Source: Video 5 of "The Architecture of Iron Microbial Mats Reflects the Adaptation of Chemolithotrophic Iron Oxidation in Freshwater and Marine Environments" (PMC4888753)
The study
The authors image intact mats of iron-oxidizing bacteria from a freshwater site and deep-sea vents, and grow sheath-forming bacteria in small glass chambers under the microscope. Sheaths are hollow tubes of iron oxyhydroxide in which filaments of cells can live.

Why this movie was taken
It is part of the culture work on freshwater sheath-formers (Leptothrix ochracea, an enrichment, not a pure isolate). The inoculum was sheath-rich iron mat from Lakeside Drive, Maine, in filtered environmental water. Iron sulfide at one end of the chamber and air at the other set up opposing Fe(II) and oxygen gradients; which side of the frame faces which end is not stated. It is time-lapse transmitted light microscopy, a single panel, with no stain or fluorescent marker described, so the blue tint is not a label. Scale bar 20 µm. The frame interval and total duration are not given and no clock is printed.

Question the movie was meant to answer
How do the cells and the sheath change over time, and where are the cells relative to the sheath?

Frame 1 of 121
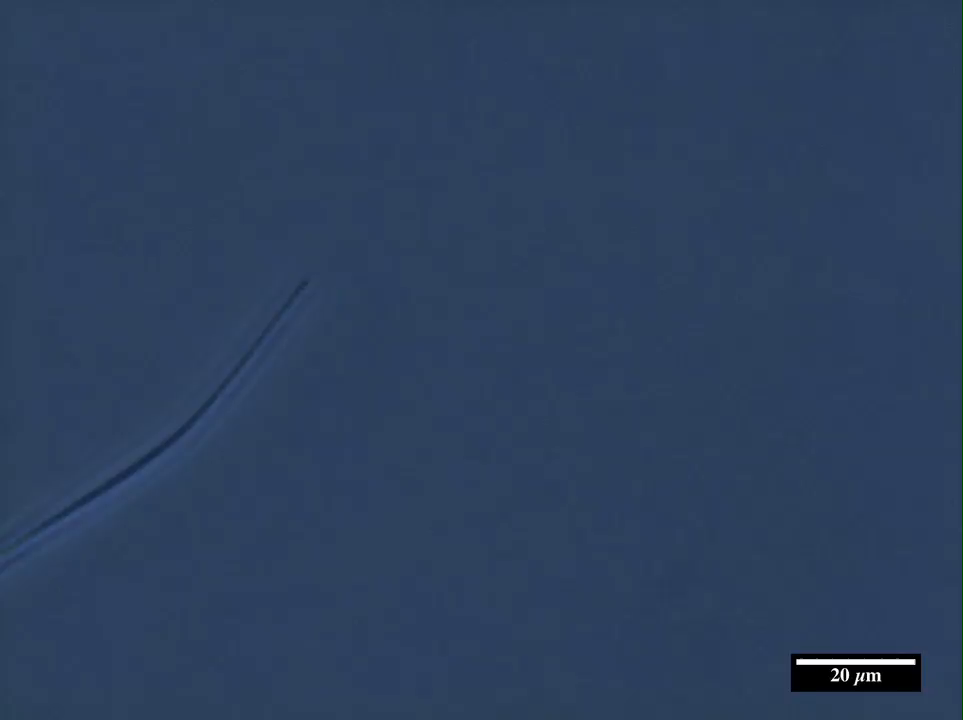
This chamber holds a sheath-forming iron oxidizer, probably *Leptothrix ochracea*, though the culture is an enrichment and the frame cannot confirm identity. These bacteria grow as chains of rod-shaped cells. They are thought to gain energy by passing electrons from Fe(II) to oxygen, and the resulting Fe(III) precipitates as oxyhydroxide on an organic matrix secreted around the chain. Building a tube keeps this mineral waste off the cell surface, and in earlier studies of natural mats most sheath was already empty, with cells filling only short stretches. Since Fe(II) also oxidizes abiotically in oxygen, the cells do best where the two opposing gradients overlap at low oxygen. The movie asks whether the chain stays put while sheath thickens around it, or advances and leaves sheath behind.

At the start, one gently curved filament enters from outside the field and ends freely in open medium, with about 70 µm visible. Its dark, continuous line could be a cell chain or a thin, lightly mineralized sheath, because no septa are resolved. The paler line alongside may be a sheath wall, or only an optical fringe. No second filament or heavy iron crust surrounds it, so the tip has unobstructed space ahead. Growth and direction cannot be judged yet.

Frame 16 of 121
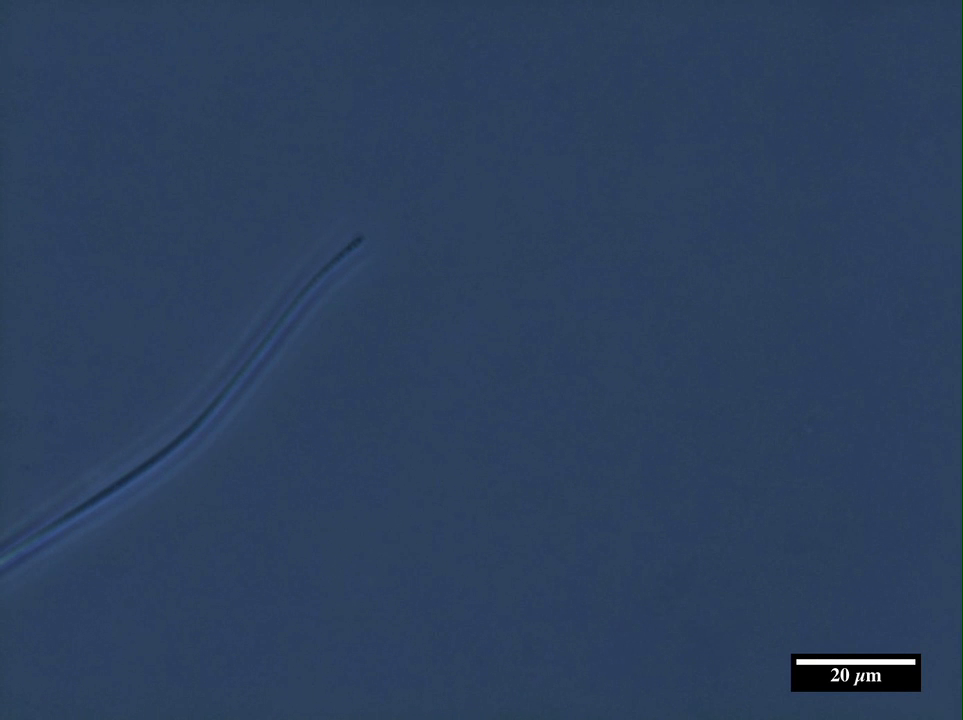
The filament is extending at its free end because the cell chain is probably gliding forward through it. The tip has advanced about 12 µm in fairly even steps of a little under 1 µm per frame, bringing the visible length to roughly 84 µm. Faint markings in the filament well behind the tip move forward at nearly the same speed, so the interior travels with the front instead of staying still while a growing tip moves away from it.

The older bend stays almost where it was while the tip veers onto a slightly different heading, so the filament is not drifting or being pushed forward as a rigid rod. The chain probably follows a path fixed by stationary sheath or by contact with the glass, and new sheath is probably laid down at or near the tip.

The end remains a short, dark line, while parallel lines become clearer along the stretch behind it. The moving markings in that stretch suggest that cells lie there too, so the paired lines need not mean an emptied tube; a focus change could create them. No septa or sheath mouth are resolved.

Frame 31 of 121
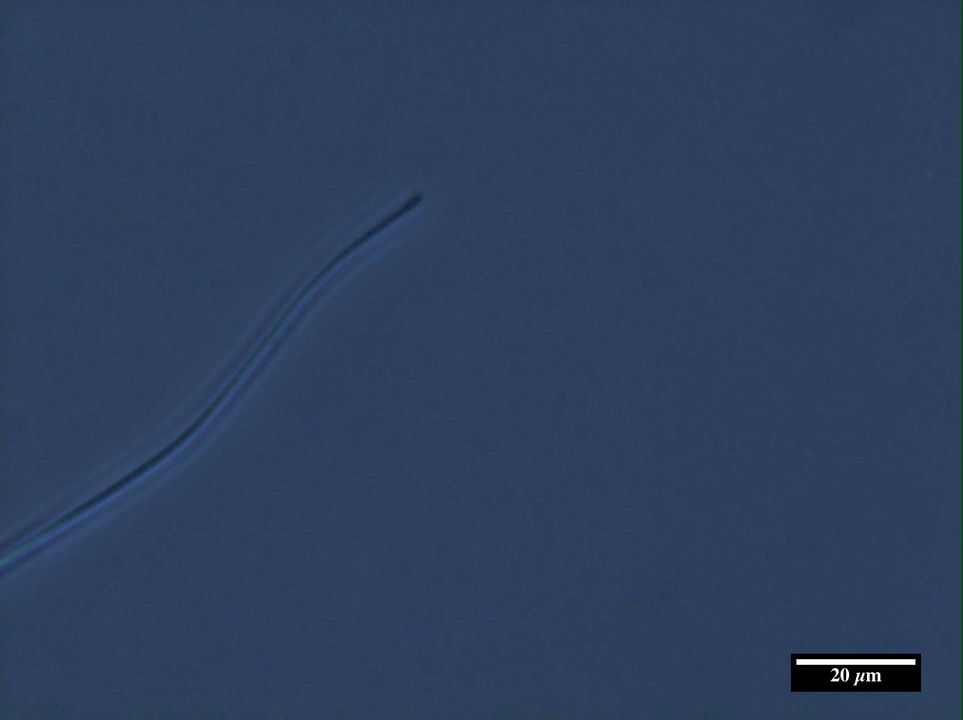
The chain keeps gliding and the filament lengthens at its free end at much the same pace, adding about another 12 µm in 15 frames, for a visible length of roughly 96 µm. Markings far behind the tip again advance with it at about 0.8 µm per frame, which argues against new length being made only in a growth zone at the front.

Both older bends hold their positions, including the one the tip made as it changed heading. Material is moving through those bends, so something stationary, probably sheath that stiffens or anchors near the front, must keep the path in place.

The dark, single-line stretch at the leading end moves with the tip and now looks longer and darker, while paired lines persist farther back. It need not mark where the cells are, because the moving markings extend well behind it, and a tip coming into better focus could look the same. No septa or empty sheath are resolved, and the older stretch does not thicken clearly.

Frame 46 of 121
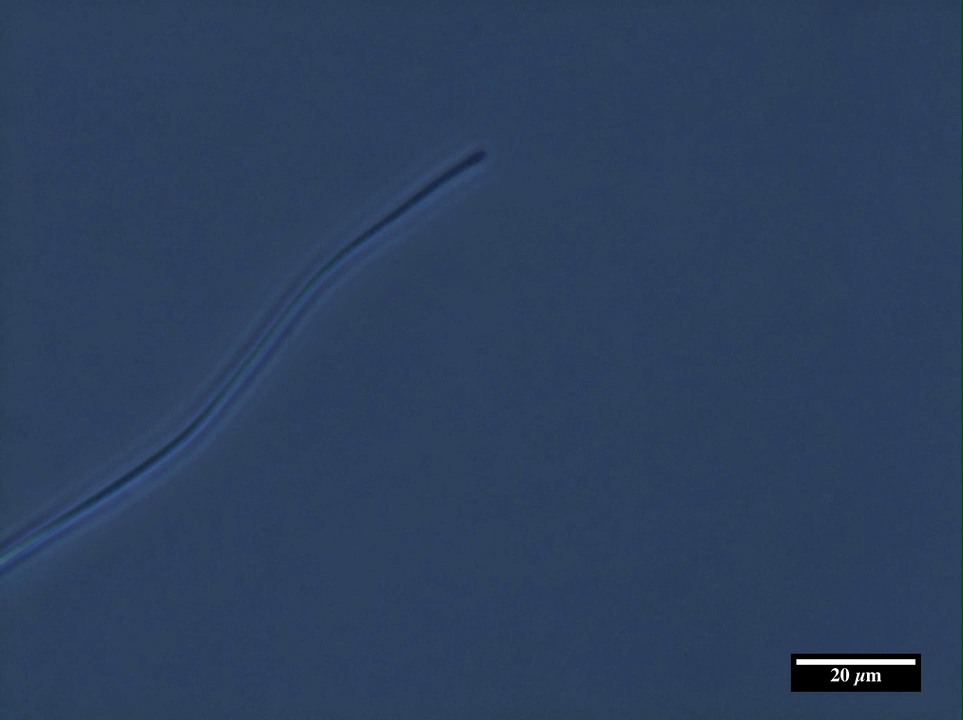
The filament keeps extending at its tip, adding about 13 µm in 15 frames and bringing the visible length to roughly 109 µm, and the chain behind is moving with it. Markings between roughly 20 and 70 µm behind the tip advance at about 0.85 µm per frame, the tip's own rate, and hold their distances from it. Growth spread along the chain would draw these markings apart, and growth confined to the front would leave the rear ones behind; neither is seen, so the advance is probably gliding.

Both older bends still hold, and the new stretch is nearly straight. The cells therefore probably slide through a stationary tube whose course was set as the tip passed.

The dark, single-line stretch has lengthened because its rear boundary stays near the newer bend while the tip moves on. Moving markings lie on both sides of that boundary, so it is not the rear of a short chain and probably reflects focal depth. No septa, empty tube or thickening older wall is resolved.

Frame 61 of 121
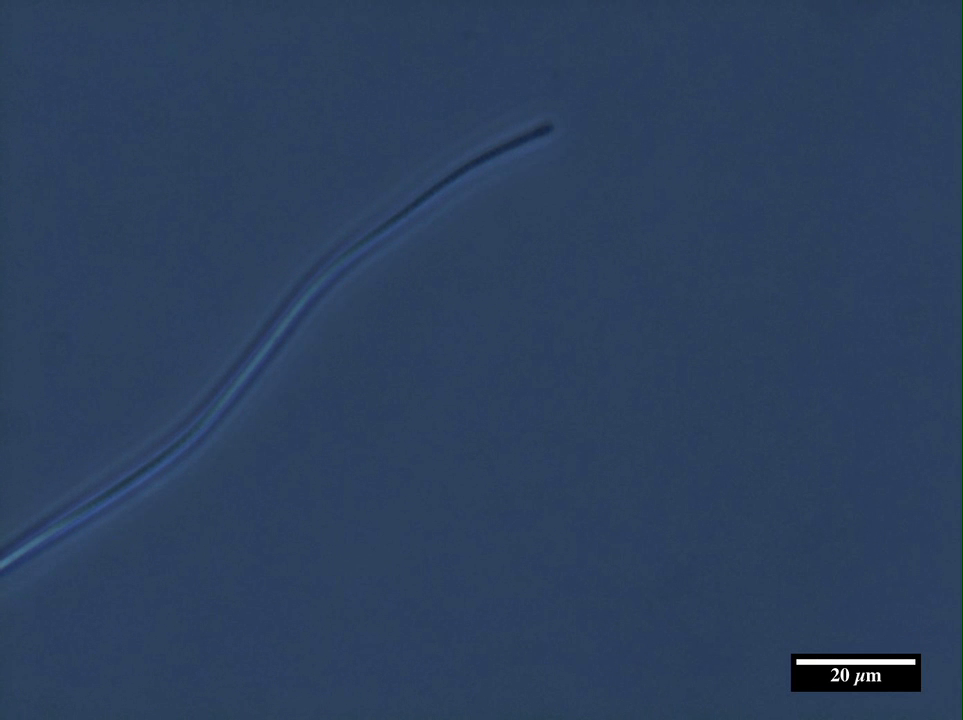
The chain keeps gliding and the filament extends by about 12 µm in 15 frames, for a visible length of roughly 121 µm. It has now turned onto a flatter heading, leaving a third gentle bend where its tip had been, while the two older bends hold. Each change of course is thus preserved although markings inside keep moving forward through it, as expected if cells follow one another along a sheath that probably stiffens or anchors soon after the tip passes.

The core between the paired lines brightens along much of the older stretch at about the same time, with no rear end of a chain passing through. A departing chain would change one place after another, so focal drift is the likelier cause, although mineral build-up in the wall is possible. Markings still travel at about 0.8 µm per frame across this stretch, so it is not empty.

The rear boundary of the dark leading stretch has moved forward somewhat, probably for the same focal reason. Septa remain unresolved.

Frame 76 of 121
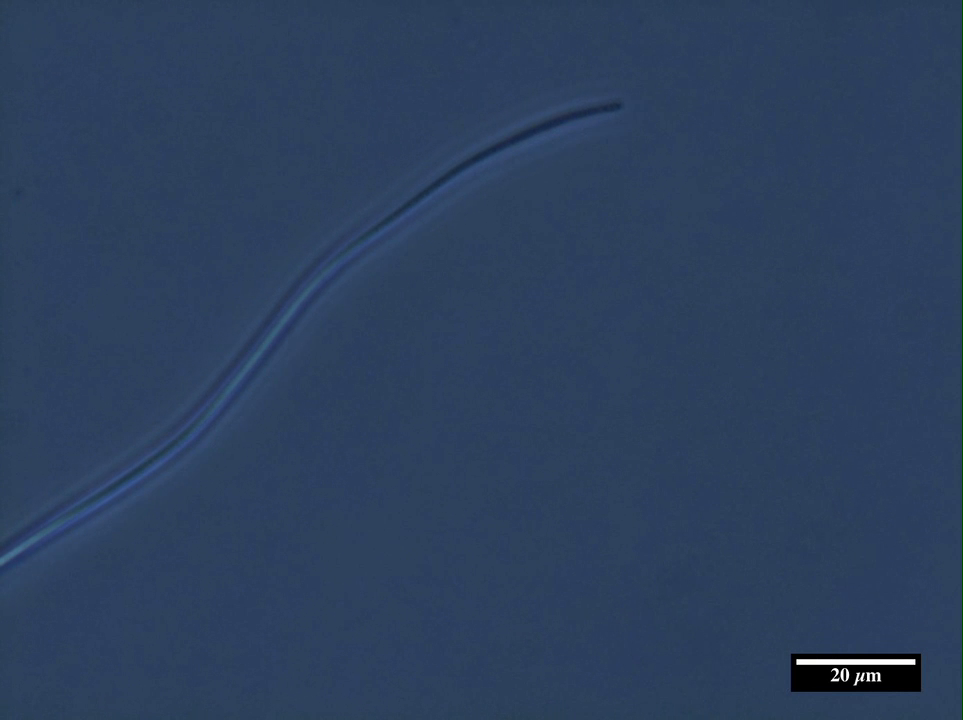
The chain glides on, and the filament extends by about 12 µm in 15 frames, reaching a visible length of roughly 133 µm. That is nearly double the starting length with no clear change in pace. Markings tens of micrometres apart along the chain still advance together at about 0.85 µm per frame and keep their distances from the tip, so the new length comes from the chain moving forward and any cell growth is too small to see over this interval.

The tip turns gradually onto a still flatter heading, and the new stretch forms a smooth arc while the older path holds. The front cells may be steering within the Fe(II) and oxygen gradients, but the gradients' direction is unknown.

The dark leading stretch has lengthened because its rear boundary barely moved, while markings pass across that boundary. It therefore does not mark the rear of the chain. The older core has also stopped brightening, which fits focal drift better than steady mineral build-up. No empty sheath has appeared, so cells probably fill the whole visible filament.

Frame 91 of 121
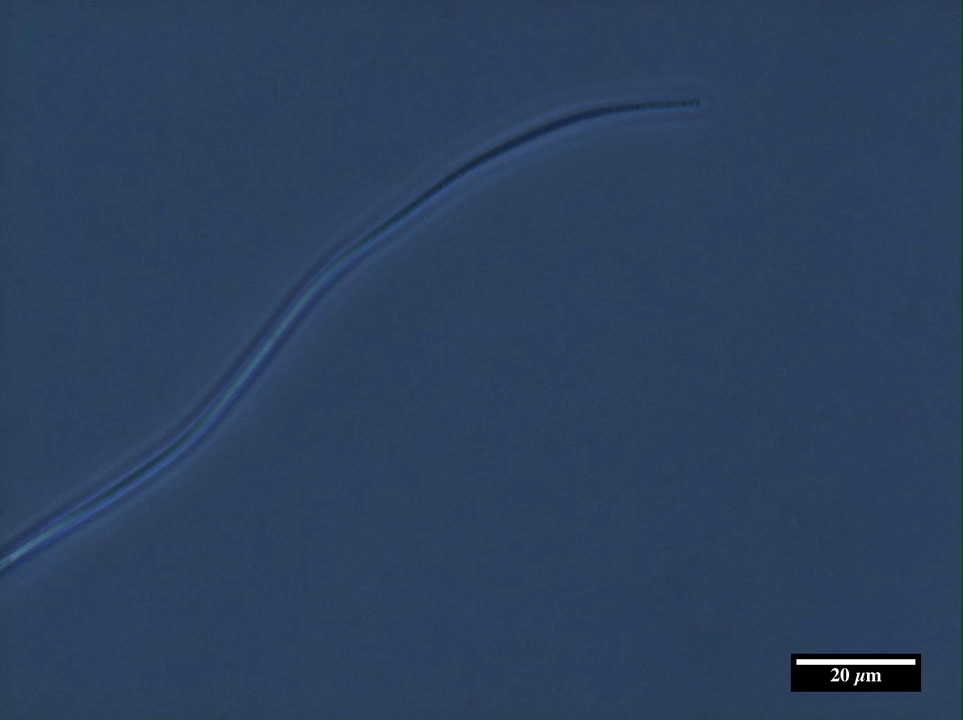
The cell chain is still gliding forward, adding about 13 µm in 15 frames for a visible length of roughly 147 µm. The tip has levelled off from its earlier upward slope, extending the smooth arc, while the path behind it stays in place. The steady pace while it turns shows no sign that the front is running short of Fe(II) or oxygen, though neither is measured.

The newest 10–15 µm looks thinner and paler, with faint fringes on both sides, so the tip is probably leaving the focal plane, although thinner, less mineralized new sheath is possible. The darkest part has stayed behind instead of advancing with the tip, as a focal effect would.

Beads about 1–2 µm apart are now visible near the tip and travel with it. They are probably real structure in the cell chain, but cells of *L. ochracea* from Lakeside Drive averaged 3 µm long (PMC3060100), so the beads could be septa between short cells or granules inside longer ones.

At the older end, the filament has just begun to narrow where it enters the field. This could be the rear of the chain arriving, but only about 1 µm is in view.

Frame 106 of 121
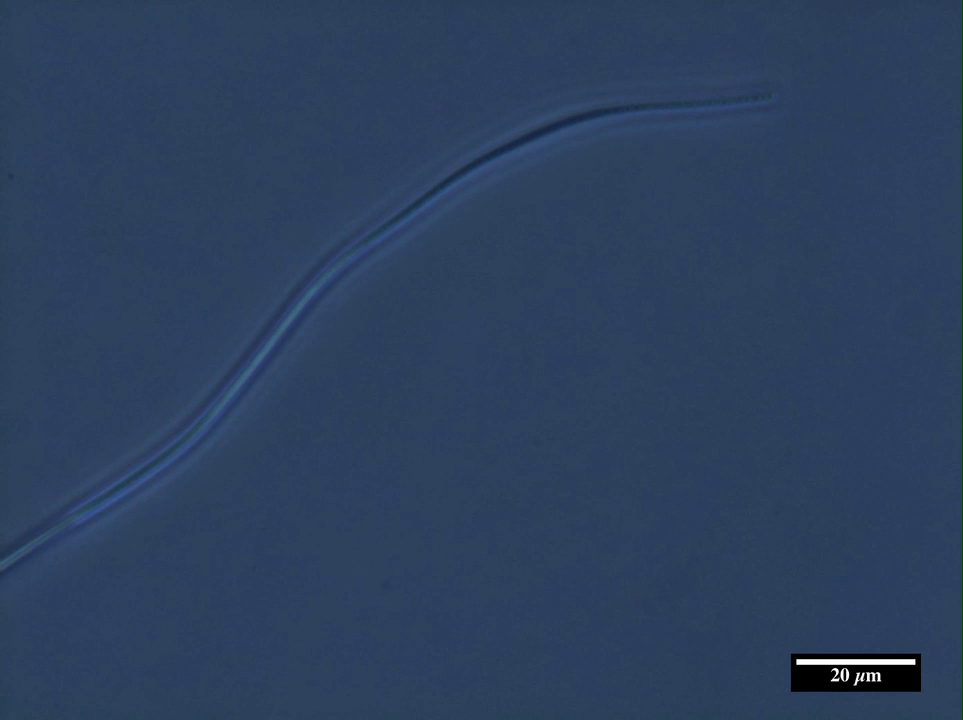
The cell chain is moving forward as a unit and probably vacating its sheath, because what looks like its rear end has now entered the field. At the older end, a distinct boundary travels toward the tip, covering about 10 µm in 13 frames, while the filament's path stays put. Ahead of it the filament keeps its broad, multi-line profile and its forward-moving markings; behind it only a narrower, paler strand remains with no forward-moving markings, which is probably empty sheath.

Front, middle and rear move at nearly the same rate, roughly 0.8 µm per frame. That is gliding of a chain about 145 µm long, with any cell growth too small to detect here. Sheath is probably secreted by the moving chain and left as a stationary tube. This fits earlier reports that *L. ochracea* chains leave their extending sheath by moving out of it at 1–2 µm per minute (cited in PMC5037351).

The beads near the tip keep the same uneven spacing as they advance, which supports reading them as part of the cells, though septa are not identified with certainty.

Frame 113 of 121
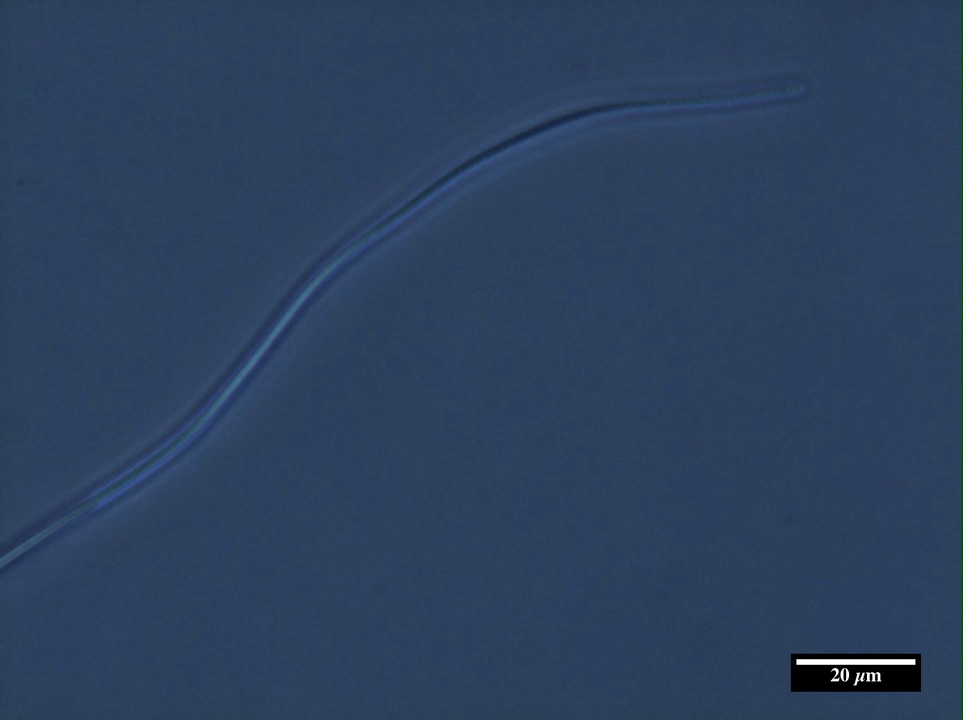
The cell chain is still gliding as a unit and probably leaving empty sheath behind it, because its two ends and the markings between them keep moving in step. The tip advances about 6 µm and the rear boundary about 5 µm in seven frames, so both move at roughly 0.7–0.8 µm per frame and the stretch between them stays near 145 µm. Any growth of the chain is too small to detect here.

The narrow, pale strand behind the boundary has lengthened to roughly 18 µm and stays in line with the old path, without obvious collapse or thickening. The tube therefore probably keeps its shape once vacated, and the cells move away from the iron oxide they have deposited.

The darkest stretch and the bright core stay in place as the chain slides through them, so they probably reflect the filament's height relative to focus rather than cell position. The tip has changed from beaded to a paler, rounded end. This is probably the same focal effect rather than a change in the cells, since the chain's speed and form do not change.

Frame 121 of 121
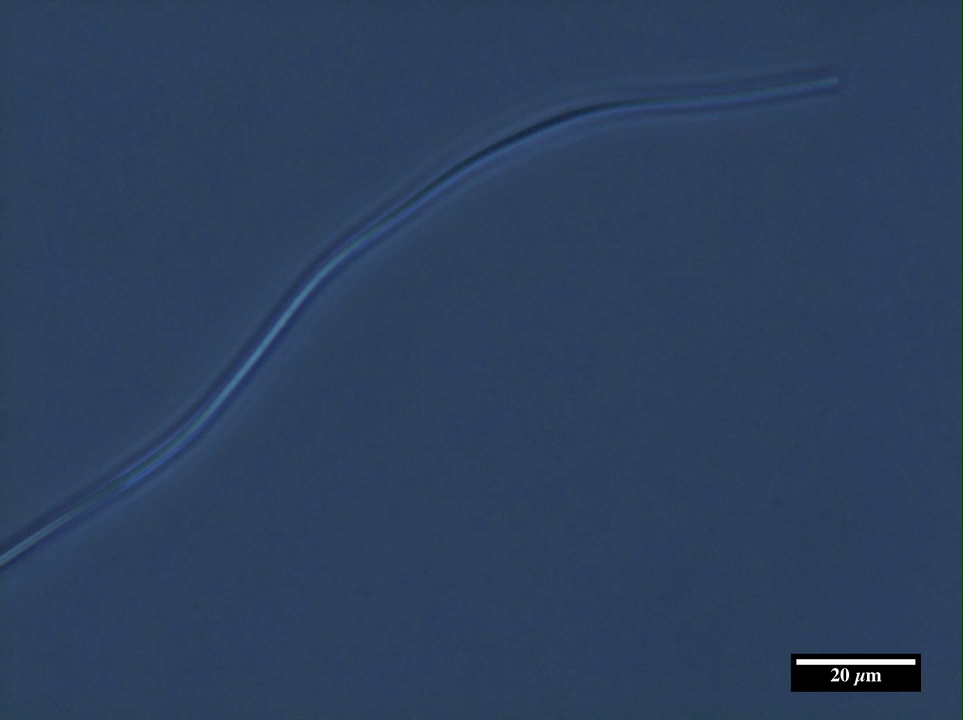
The cell chain is still moving forward and vacating its sheath at the rear. The tip and the rear boundary each advance about 6 µm in eight frames, keeping roughly 145 µm between them, so the sheath lengthens at the front while the chain itself does not. What propels the chain is not visible. In *L. ochracea*, a published model has moving cell filaments excrete nanofibrils that are encrusted with iron oxyhydroxide at once, and links this secretion to the movement (summarized in PMC13386937). That could drive this chain too, but gliding against the tube would look the same.

The tip now bends slightly upward from its flat run, so the front can still change course, while the older path holds. The narrow strand left behind reaches about 24 µm and neither collapses nor visibly thickens, so any later mineral build-up is too slow or slight to see here.

The movie's answer is probably that cells occupy the advancing front section and leave a stationary, empty tube behind them. Without a stain for cells, "empty" remains an inference.

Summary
This filamentous bacterium, probably *Leptothrix ochracea*, is thought to oxidize Fe(II) with oxygen and trap the resulting iron oxyhydroxide in a secreted sheath, away from its cells. With no clock, timing is in frames. From frame 1 to 121 the free tip advanced about 100 µm, at a near-constant 0.8 µm per frame, through several changes of heading. The path behind it held its bends throughout.

The chain glides as a unit. Markings far behind the tip move forward at the tip's rate from early in the movie and keep their distances from it, which neither a growth zone at the front nor growth along the chain would produce. The dark leading stretch is not a short chain, because moving markings cross its rear boundary; it probably reflects focal depth. At about frame 91 a probable rear end entered the field, and it moved forward in step with the tip until frame 121. The cells therefore probably travel as a chain about 145 µm long, leaving a narrow tube behind, about 24 µm of it visible by the end. Any growth was too small to detect.

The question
This movie answers it largely. Cells probably occupy the leading 145 µm or so, with empty sheath behind them; frames 106, 113 and 121 show this best, as a broad profile giving way to a narrow strand at a boundary that moves forward. Markings move ahead of the boundary but not behind it. The sheath lengthens at the front and its older part stays put, with no clear thickening. Two other movies of the paper agree. In the one sharing this caption, an end travels at a similar rate per frame along a filament that stays in place, with markings moving ahead of it; in one from another seep, a beaded chain advances and leaves a thin, two-lined strand.

However, there is no cell stain and no sheath mouth is seen, so "cells" and "empty" are inferences. Beads 1–2 µm apart near the tip (about frames 88–106) travel with it and are probably part of the cells, but they may be septa or granules. A focus change alone could not make the rear boundary, the markings and the tip all move at one speed.

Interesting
First, front, middle and rear move in step. Movement is coordinated along the chain and far faster than any growth. I am fairly confident. With cells about 3 µm long, as measured at this site (PMC3060100), 145 µm would hold nearly 50 cells, more than the 10–20 described for moving *L. ochracea* filaments (PMC13386937). A membrane or DNA dye could count cells, and chains of different lengths could show whether speed depends on cell number.

Second, at 0.8 µm per frame, a 145 µm chain would take about 180 frames to pass any point. If cells drive mineralization, this passage time could limit how much oxide each sheath segment receives, consistent with the unthickened strand. I am unsure, because light contrast measures oxide poorly. Timed lectin staining of the organic matrix, with electron microscopy or iron mapping along the tube, could test it.

Third, the tip changes heading in open medium at nearly constant speed. It could be sensing the Fe(II) and oxygen gradients, or wandering passively. Another movie from the paper, of a different seep, is captioned as showing growth towards higher oxygen, but here the gradient's direction is unknown, so I have low confidence in steering. Microelectrode profiles, reversed gradients and many tracked tips would separate these.

